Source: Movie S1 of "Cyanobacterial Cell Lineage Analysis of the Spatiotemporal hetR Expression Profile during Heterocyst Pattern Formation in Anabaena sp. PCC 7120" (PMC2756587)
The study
The authors grow single filaments of the cyanobacterium Anabaena sp. PCC 7120 under the microscope without combined nitrogen, a condition in which some cells can become heterocysts (cells specialised for nitrogen fixation), and follow cell lineage, gene expression and pigment fluorescence.

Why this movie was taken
It is one of two three-channel recordings of a filament in a liquid microchamber (200 × 200 × 8 µm) moulded in nitrogen-free agar. The strain carries gfp driven by the hetR promoter; hetR is a gene required for heterocyst development. Left, bright field; middle, PhetR::gfp signal (reports hetR promoter activity); right, phycobilisome fluorescence (light-harvesting pigment complexes). Wide-field, 20× objective, 30 °C, under growth light, imaged about hourly. The printed number is hours after nitrogen step-down, 0 to 72. Scale bar 45 µm.

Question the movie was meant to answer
How do cell shape and division, hetR promoter activity and phycobilisome fluorescence change, if at all, in each cell along one filament after nitrogen removal, and when and where do any heterocysts appear?

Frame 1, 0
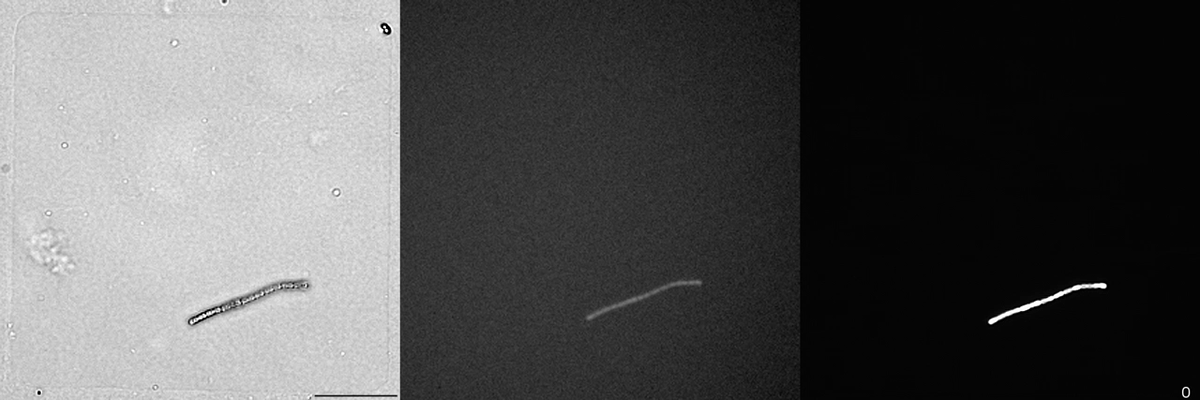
Anabaena grows as a chain of cells that share an outer membrane and exchange small molecules with their neighbours. With combined nitrogen, essentially all are vegetative cells, which divide and photosynthesise, harvesting light with phycobilisomes. After nitrogen is removed, other work shows that 2-oxoglutarate accumulates and, through NtcA and NrrA, raises expression of hetR. HetR promotes its own expression, while the diffusible inhibitors PatS and HetN restrain neighbouring cells, so only about one cell in ten to twenty becomes a heterocyst. That cell stops dividing, builds a thick envelope that limits oxygen entry, fixes N2 and feeds its neighbours, which supply it with carbon. The movie asks which cells raise hetR, and when, relative to their divisions and pigment loss.

At step-down the filament is a vegetative chain about 65 µm long, so probably fifteen to twenty cells. Phycobilisome fluorescence is strong everywhere, only slightly weaker in a short segment toward one end, and there are no dark gaps, so no cell has visibly dismantled its antennae, though signal this bright could hide modest differences. The hetR promoter reporter is faint and even, consistent with low basal expression, perhaps with some pigment autofluorescence. No single cell stands out in shape or in either signal, so no pattern is visible yet.

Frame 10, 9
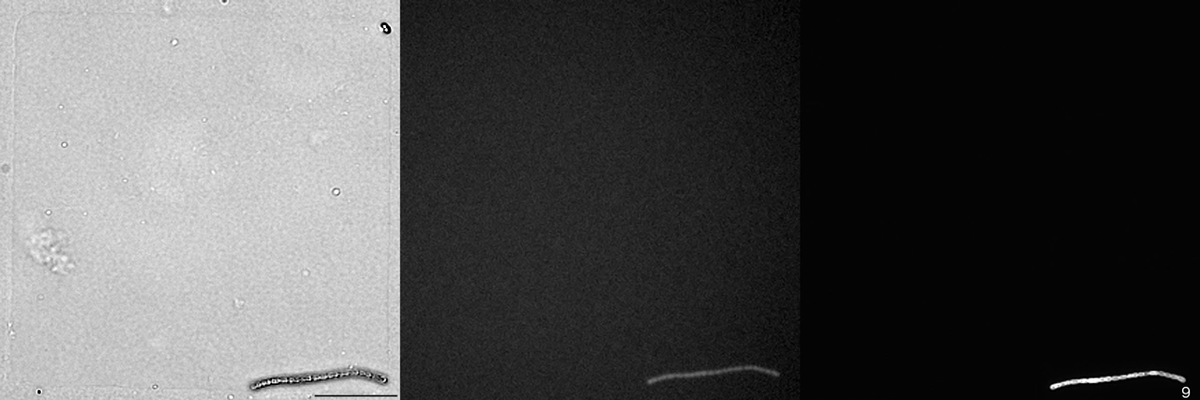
The filament keeps growing, but slowly. It lengthens by about an eighth in nine hours, a pace that would need some fifty hours to double, so it has probably added only a few cells; individual divisions cannot be resolved. Handling, low initial activity or early nitrogen shortage could each explain this; nothing here reports nitrogen status directly.

Phycobilisome fluorescence weakens along much of the chain, most in the half nearer the chamber wall, and becomes more uneven from cell to cell. In other work, nitrogen-starved Anabaena uses NblA to dismantle phycobilisomes and recycle their amino acids, which may be beginning here, although focus or acclimation to the new light could contribute. No cell has gone dark as a mature heterocyst would.

The hetR reporter remains faint and continuous, with barely a tenth more signal than at step-down and no cell clearly above its neighbours. Any early induction is therefore too weak or too even to reveal a pattern, and GFP also lags promoter activity. The filament's move to the chamber edge is probably passive drift.

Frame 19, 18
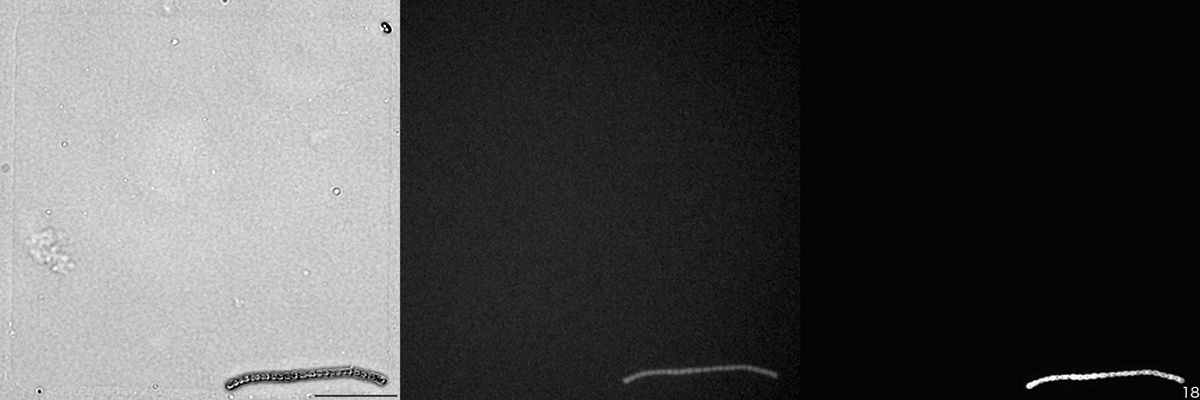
The filament is still growing 18 hours after step-down, with no sign that any cell has become a heterocyst. It lengthens gradually from about 77 to 90 µm, slightly more than in the first nine hours, so its cells are still making new protein. The nitrogen probably comes from internal reserves or traces left in the chamber. One end stays near the chamber wall while the other extends away, but growth is probably spread along the chain. The clearer beading fits ongoing elongation and division, though sharper focus would look similar.

Phycobilisome fluorescence keeps slipping to a low around hours 12 to 17 and then partly recovers by hour 18. A dip that reverses while the chain grows does not fit progressive starvation; it suggests a mild, temporary antenna loss or a change in focus. The hetR reporter rises by about a quarter along the whole chain, with no cell distinctly above its neighbours. This probably reflects a slow, shared increase in promoter activity or accumulating GFP, though thicker or better-focused cells would add to it. In other work, cell-to-cell differences in hetR expression are already evident about seven hours after step-down [PMC4382288], so this filament may be slow to become nitrogen-limited, or its differences may be below detection.

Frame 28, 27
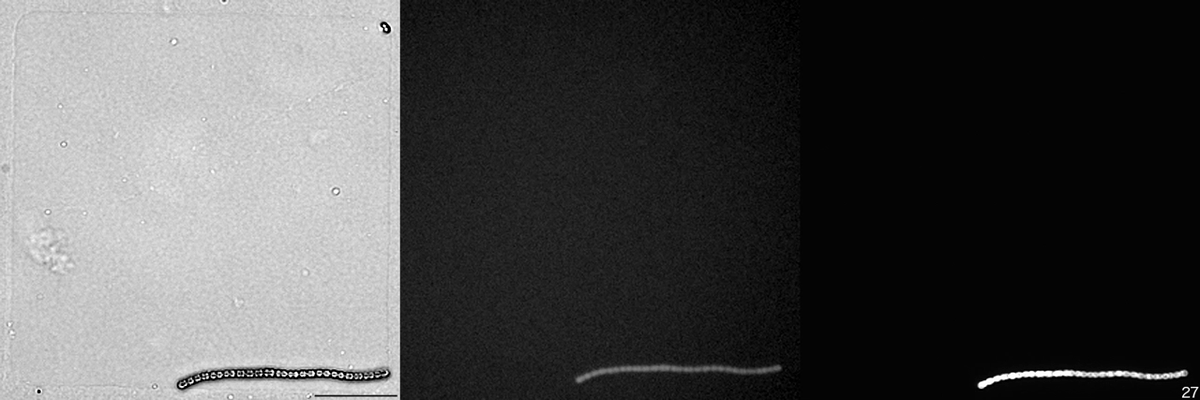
The filament is growing faster, not starving to a halt: it lengthens from about 90 to 115 µm, nearly 30% in nine hours, with most of the gain in the later hours. The cells now look like distinct, regularly spaced beads about 4 µm long, and their number rises from roughly 20 to 28, so divisions are keeping up with elongation. With no heterocyst visible, this growth probably still draws on stored or residual nitrogen, which supports the idea that this filament is becoming limited late.

Phycobilisome fluorescence recovers further and is very strong in the half toward the free end, while the half toward the chamber wall is dimmer and more beaded through most of the interval. That may reflect regional antenna loss or dilution by growth, though focus could contribute. The dimming is broad and gradual, unlike the isolated dark cell expected of a heterocyst.

The hetR reporter rises by another quarter or so along the whole chain but stays nearly even from cell to cell. A shared rise without spaced peaks fits a general increase in promoter activity before any patterning, although the chain also looks thicker, through growth or focus, which would raise the signal. No candidate cell has yet emerged.

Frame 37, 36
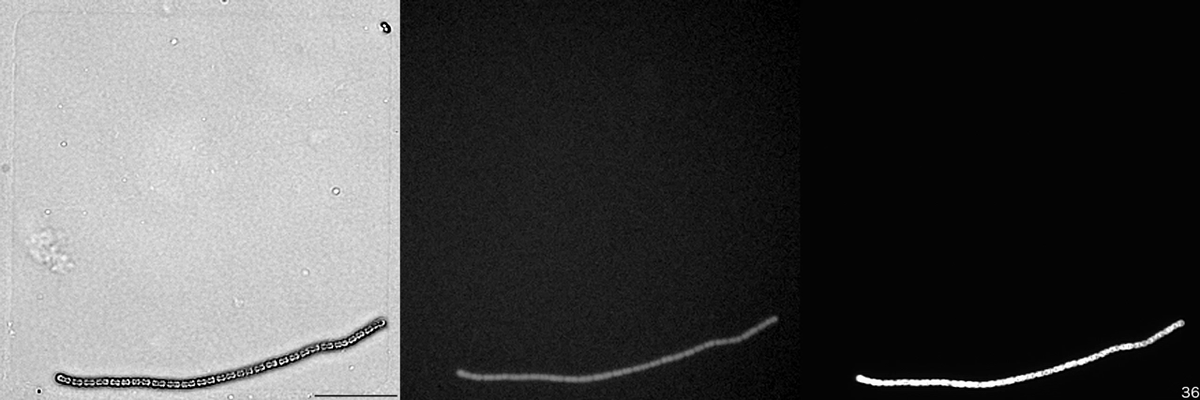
The filament is now in its fastest growth so far, so its cells are clearly not yet starved of nitrogen. It lengthens from about 115 to 185 µm, roughly 60% in nine hours, a pace that would double it in about 13 hours. Division keeps up: bead number climbs from roughly 28 to the low forties at nearly constant length, and faint new septa appear in the middle of several beads, turning single cells into the paired units now common along the chain. With no heterocyst evident, residual or stored nitrogen is still the likeliest supply. The bending and sliding probably come from growth against the chamber walls.

Phycobilisome fluorescence stays strong, and the dimmer half toward the wall brightens and becomes more even without fully matching the other half. That weakens my suggestion of regional antenna loss at hour 27; focus or a reversible change is more likely.

The hetR reporter edges up by about 15%, more slowly than before and still nearly evenly. No cell shows the local rise expected of a developing heterocyst, although single-cell differences may be blurred at this magnification.

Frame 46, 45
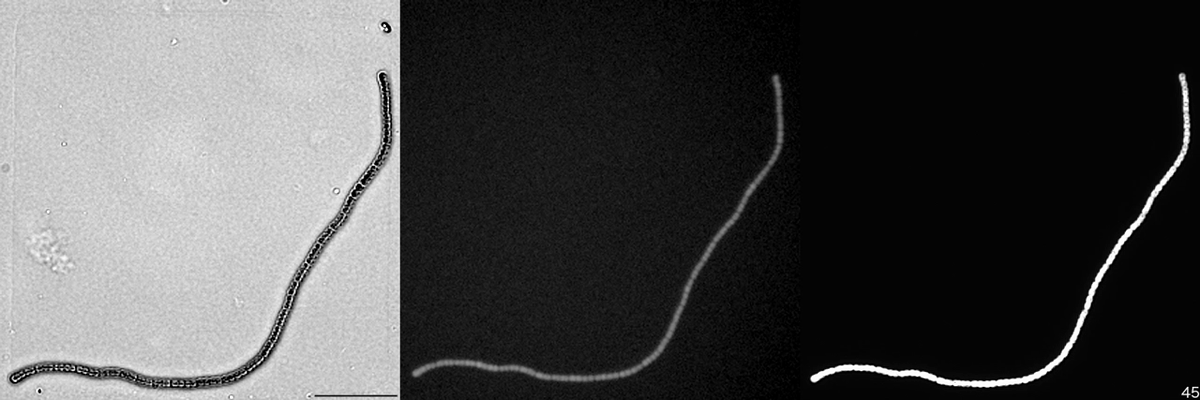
The filament keeps growing exponentially, and its cells still show no sign of stopping to differentiate. It lengthens from about 185 to 320 µm, a doubling time near 11 to 12 hours, slightly faster than before. From about hour 39 it spans the chamber, so further growth makes it bend and drives one end along the wall. Lines of descent are now partly readable: stretches that were one bead near hour 30 become two and then four, bounded by older, deeper septa, while bead number roughly doubles to almost ninety. The sharper blocks of cells around hour 44 coincide with a change of focus.

The filament is now almost five times its starting length with phycobilisomes still strong, so I leaned too heavily on stored nitrogen; nitrogen left in the medium or agar is more likely. No cell has lost its phycobilisome signal, although blur from bright neighbours could mask a partial loss. The hetR reporter has nearly levelled off at about twice its step-down brightness, and it stays even. That probably marks a raised but unpatterned promoter activity, part of which could be thicker cells or better focus, and no spaced cells stand out.

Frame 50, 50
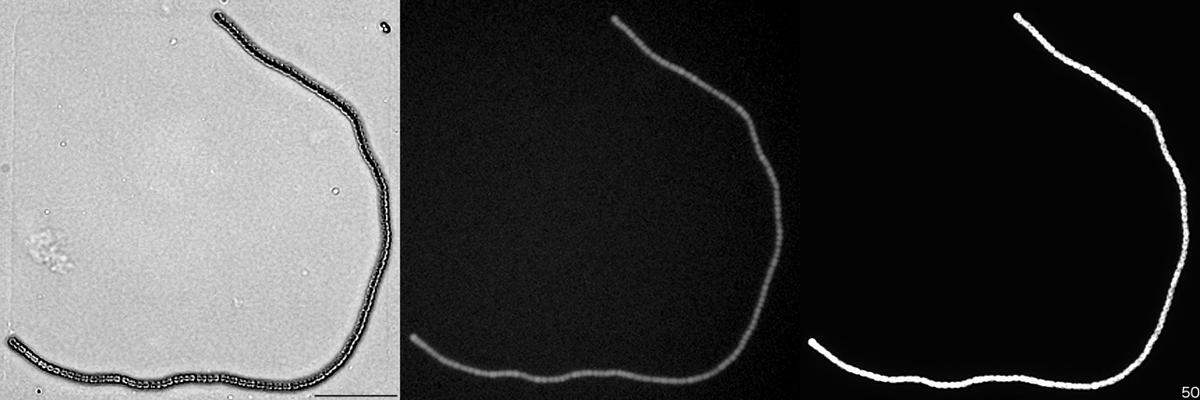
The filament is still growing exponentially, so nitrogen supply still seems to match demand. It lengthens from about 320 to 430 µm in five hours, keeping the doubling time near 11 to 12 hours, which at nearly constant cell length means roughly thirty added cells. The confined chain curves along the walls: one end is pushed up one side wall, while the other turns back into the chamber.

In the last two hours, a stretch of many neighbouring cells beside the opposite wall shows weaker, more granular phycobilisome fluorescence. If real, this could be the start of antenna breakdown as nitrogen finally runs short. However, cells near that wall were already dimmer at hour 45, and similar regional dimming evened out before, so focus or illumination there could explain it. No single cell has gone dark.

The hetR reporter holds its raised, nearly even level with almost no further increase. No candidate heterocyst is visible.

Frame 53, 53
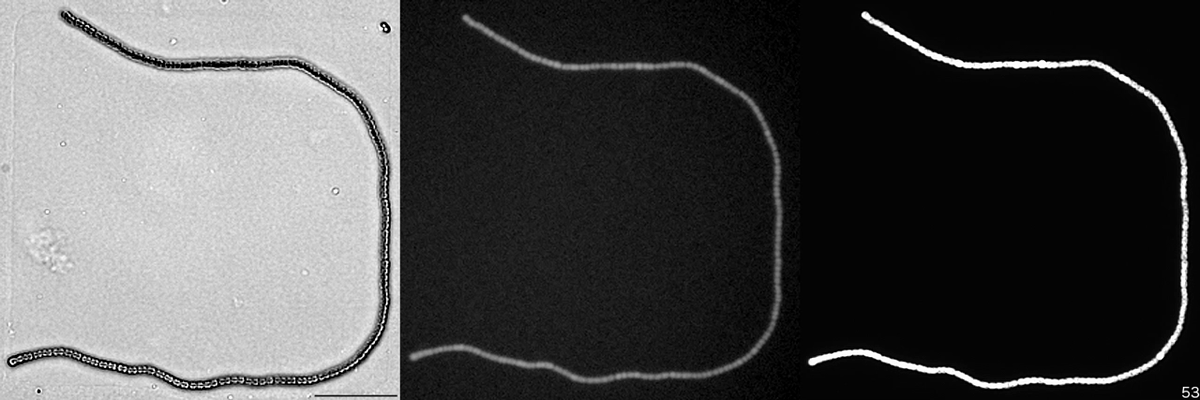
The filament continues growing exponentially, showing that its cells still have enough usable nitrogen to make new protein. It lengthens from about 430 to 520 µm in three hours, keeping a doubling time near 11 hours. The chain does not thin as it extends and its beading stays regular, so division is probably keeping pace with elongation, though single divisions remain unresolved. With its other end held near one wall, the chain expresses most of this growth as its free end pushing round the chamber and across the far side.

The granular, weaker phycobilisome signal beside the wall has not deepened. Growth has carried different cells onto that wall and they look granular too, while much of the free arm is bright again by hour 53. That favours position or focus over the antenna breakdown I raised at hour 50.

The hetR reporter remains low and nearly even, with no cell or spaced set of cells clearly rising, so no candidate heterocyst is visible.

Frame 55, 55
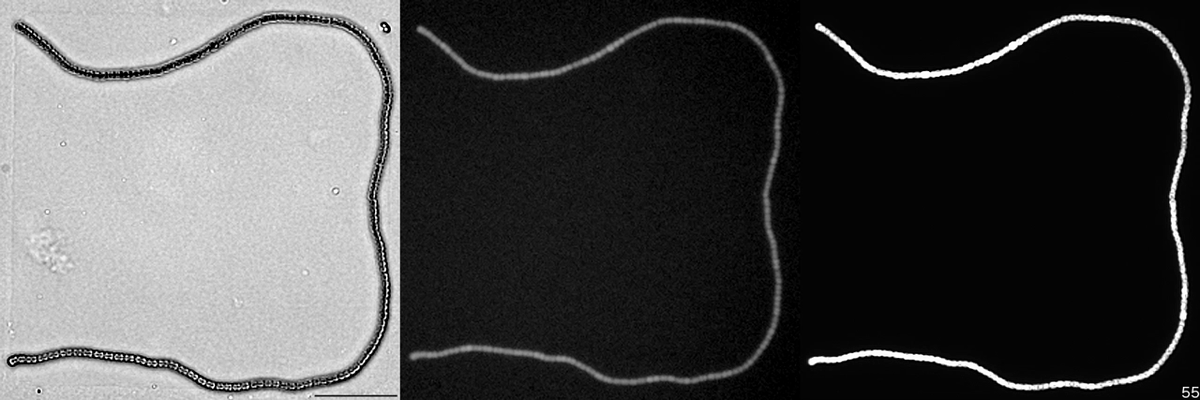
The cells are still elongating along the chain, so growth is outpacing the room available and the filament has begun to buckle. It lengthens from about 520 to 590 µm in two hours, a doubling time near 10 to 11 hours, while the free end advances only about 25 µm. Much of the new length goes into a deeper wave in the free arm and an inward bend where the chain leaves the side wall. The bend probably reflects compression and friction against the wall. The chain stays unbroken through it.

The weaker, granular phycobilisome stretch now runs around the corner onto the next wall. It begins about a quarter of the way from the free end at both times, so it may be travelling with its cells, which weakens my hour-53 preference for wall position. Local tilt or focus could travel with them too, and no single cell has gone dark.

The hetR reporter remains low and nearly even, so no heterocyst candidate is visible.

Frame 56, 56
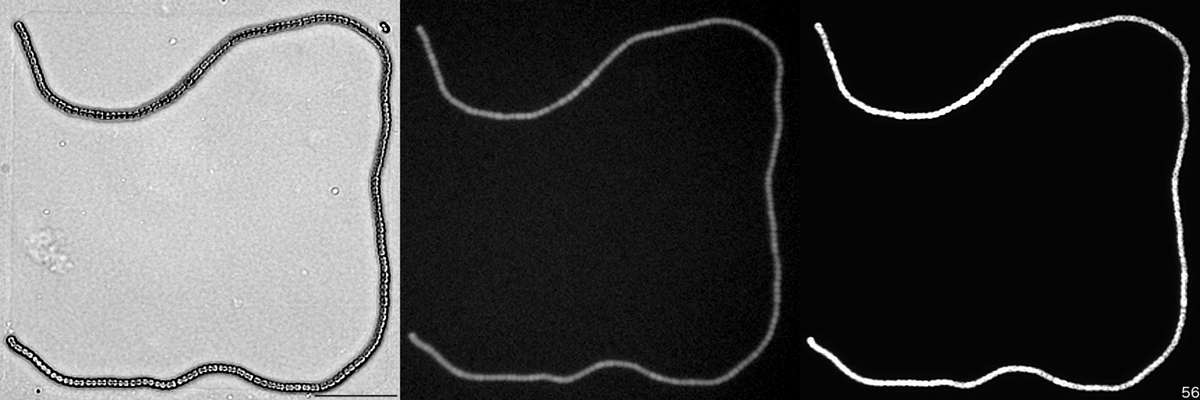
The cells keep elongating at an undiminished rate, but both ends of the filament are now against the same wall, so new length can only go sideways. The chain lengthens from about 590 to 630 µm in one hour, in line with a doubling time of 10 to 11 hours. The free end stays put while its arm sags roughly 20 µm deeper into the chamber. The other end slides a short way up the wall, and the chain along the neighbouring wall buckles into a fresh wave. Buckling away from both ends fits growth spread along the chain, and the filament bends without breaking.

The weaker, granular phycobilisome stretch still begins about a quarter of the way from the free end and has not darkened, while the sagging arm stays bright. That modestly supports a property of those cells, though focus remains possible. The hetR reporter is low and nearly even, with no visible heterocyst.

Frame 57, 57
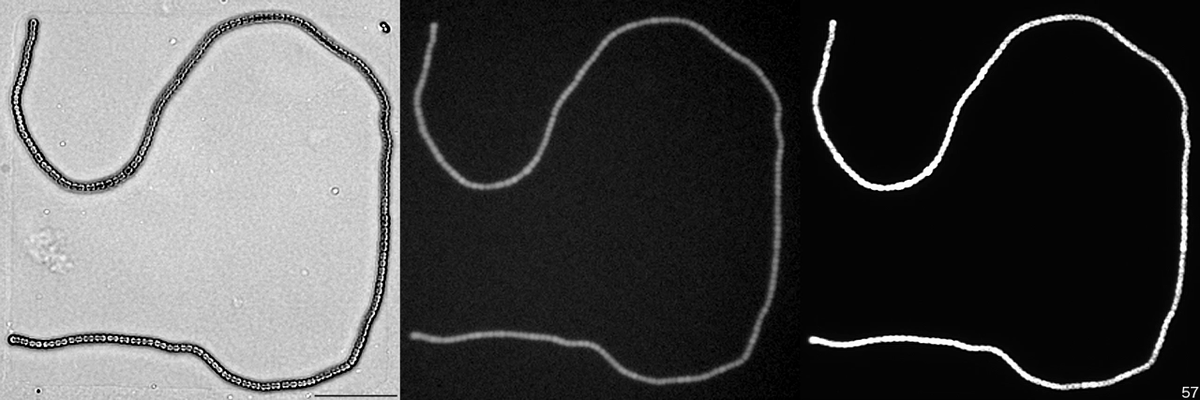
The filament is still growing exponentially, and its cells relieve the confinement by buckling further. The chain lengthens by about 7 to 8% in the hour, from about 630 to 675 µm, close to the earlier rate, so any compressive load is not visibly slowing elongation. The free arm sags about 40 µm deeper, twice as far as in the previous hour, and now bears on the wall behind its tip. At the other end the chain lifts off the neighbouring wall in a broad bow. Small length gains make large sideways displacements once the chain is buckled, so the faster sag does not require faster growth.

The sagging appears to have drawn cells from the granular, weaker phycobilisome stretch into the loop, where they now look brighter. That weakens my hour-56 suggestion of a property of those cells and favours position or focus. The hetR reporter remains low and nearly even, and no cell has lost its phycobilisomes or become a visible heterocyst.

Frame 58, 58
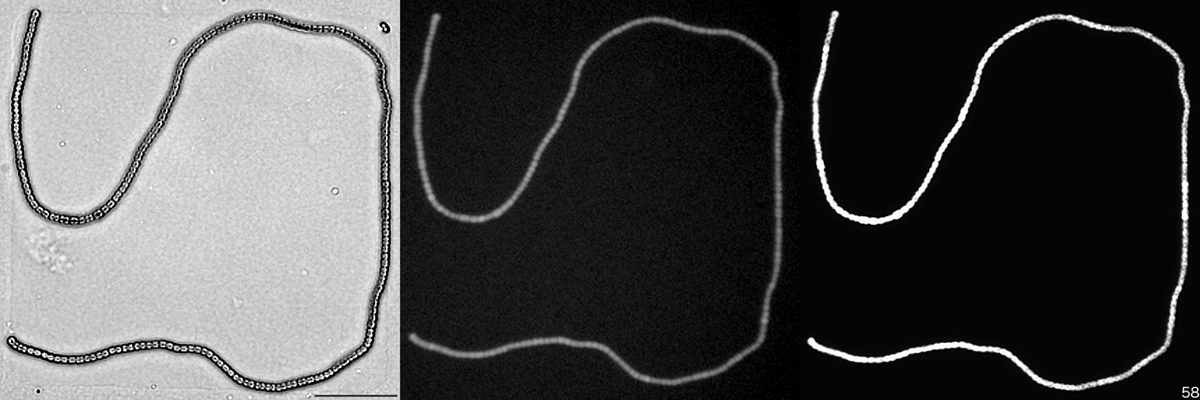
The cells are still growing at essentially the same rate, and the filament takes up the extra length by folding in several places at once. It lengthens by about 7% in the hour, from about 675 to 720 µm. The loop in the free arm sags only about 20 µm further, half the previous hour's gain, while the chain dips inward near the far corner and bows into a second wave behind its opposite tip. Since elongation is steady, the slower sag probably reflects new length being shared among these bends, each limited by the walls, rather than slower growth.

Phycobilisome fluorescence stays strong. A narrow dark gap in the free arm appears at both times beside the same bulging cells, but it is much thinner than a cell, so it is probably a septum rather than a cell that has lost its antennae. The hetR reporter is still nearly even, but one cell on the near wall, opposite the far wall, is now about 40% above its surroundings. That is only slightly beyond the usual cell-to-cell variation, so it is a hint of local induction rather than a candidate.

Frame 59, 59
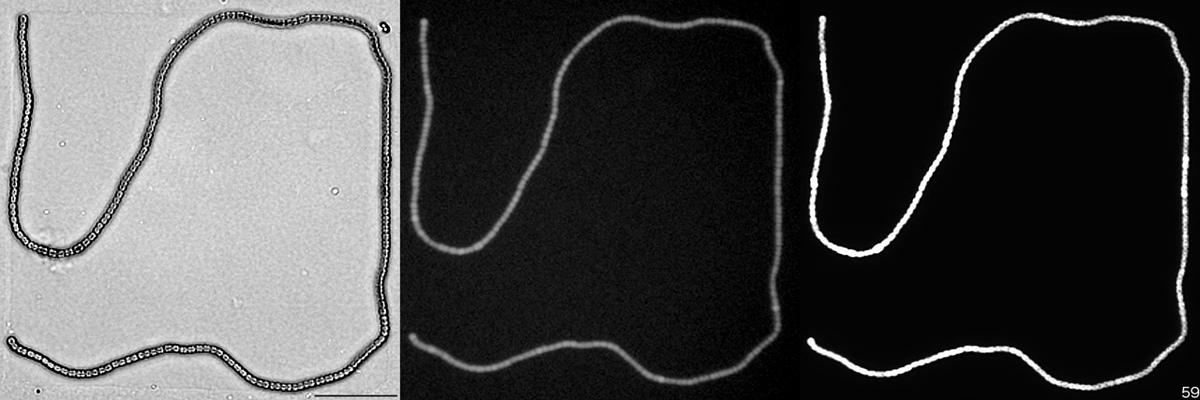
The filament now shows the first credible sign of patterning: a few isolated cells raise hetR promoter activity above their neighbours. The near-wall cell hinted at an hour ago reaches about 1.6 times its surroundings, and one farther toward the opposite tip and one on the side wall reach about 1.4 times. Each stays on the same part of the moving chain, as expected of cells rather than focus flicker. Spacing of many tens of micrometres fits HetR self-activation in single cells. Their phycobilisome fluorescence is still like that of their neighbours, so induction comes before any visible antenna loss. GFP lag means the promoter probably rose earlier.

The cells are still elongating, and growth is spread along the chain. The filament lengthens by about 7 to 8% in the hour, from about 720 to 775 µm, and loop stretches between recognisable bulging cells lengthen at a similar rate. With both ends still against the same wall, the loop sags nearly 20 µm further and the wave near the opposite tip deepens.

The thin dark gap beside a bulging cell travels with it without widening, as expected of a septum.

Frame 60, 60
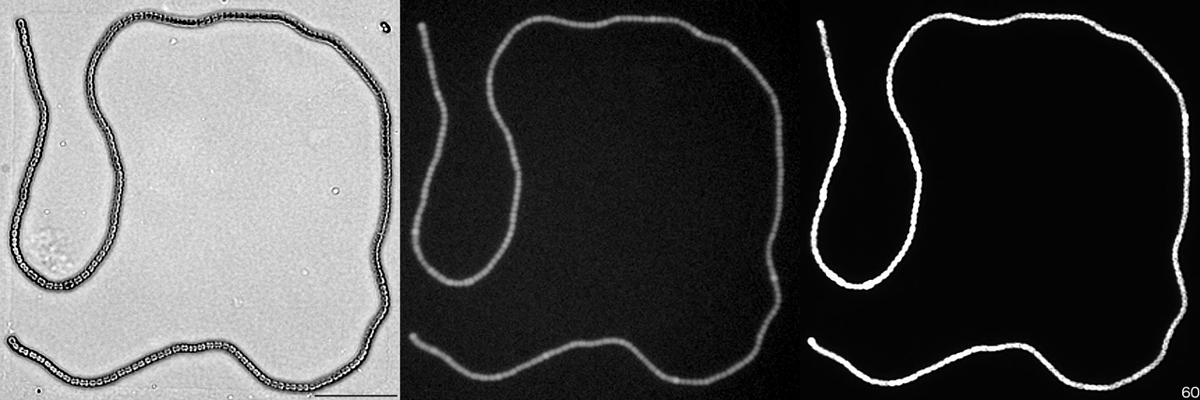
The filament is extending its early pattern: more single cells now raise hetR promoter activity, and those already bright stay so. About five spaced points on the near wall, the buckled wave and the side wall are roughly 1.35 to 1.6 times their surroundings, each on the same part of the chain as an hour ago. Their phycobilisome fluorescence remains close to that of their neighbours, with at most a slight dip in the brightest near-wall cell, so they are early candidates at most.

The cells keep elongating at an undiminished pace, and the filament also redistributes its stored bending. It lengthens by about 7 to 8% in the hour, from roughly 775 to 835 µm, a doubling time of 9 to 10 hours. The chain comes away from the far corner and cuts across it in a smoother curve, while the arch on the adjoining wall shifts some 40 µm toward the free arm. This probably means that compression overcame friction at the corner and the chain slid along the wall, adding to local growth. The free-arm loop deepens by nearly 20 µm and pinches into a hairpin, its neck narrowing from about 70 to 30 µm. The chain stays unbroken through the tighter bends.

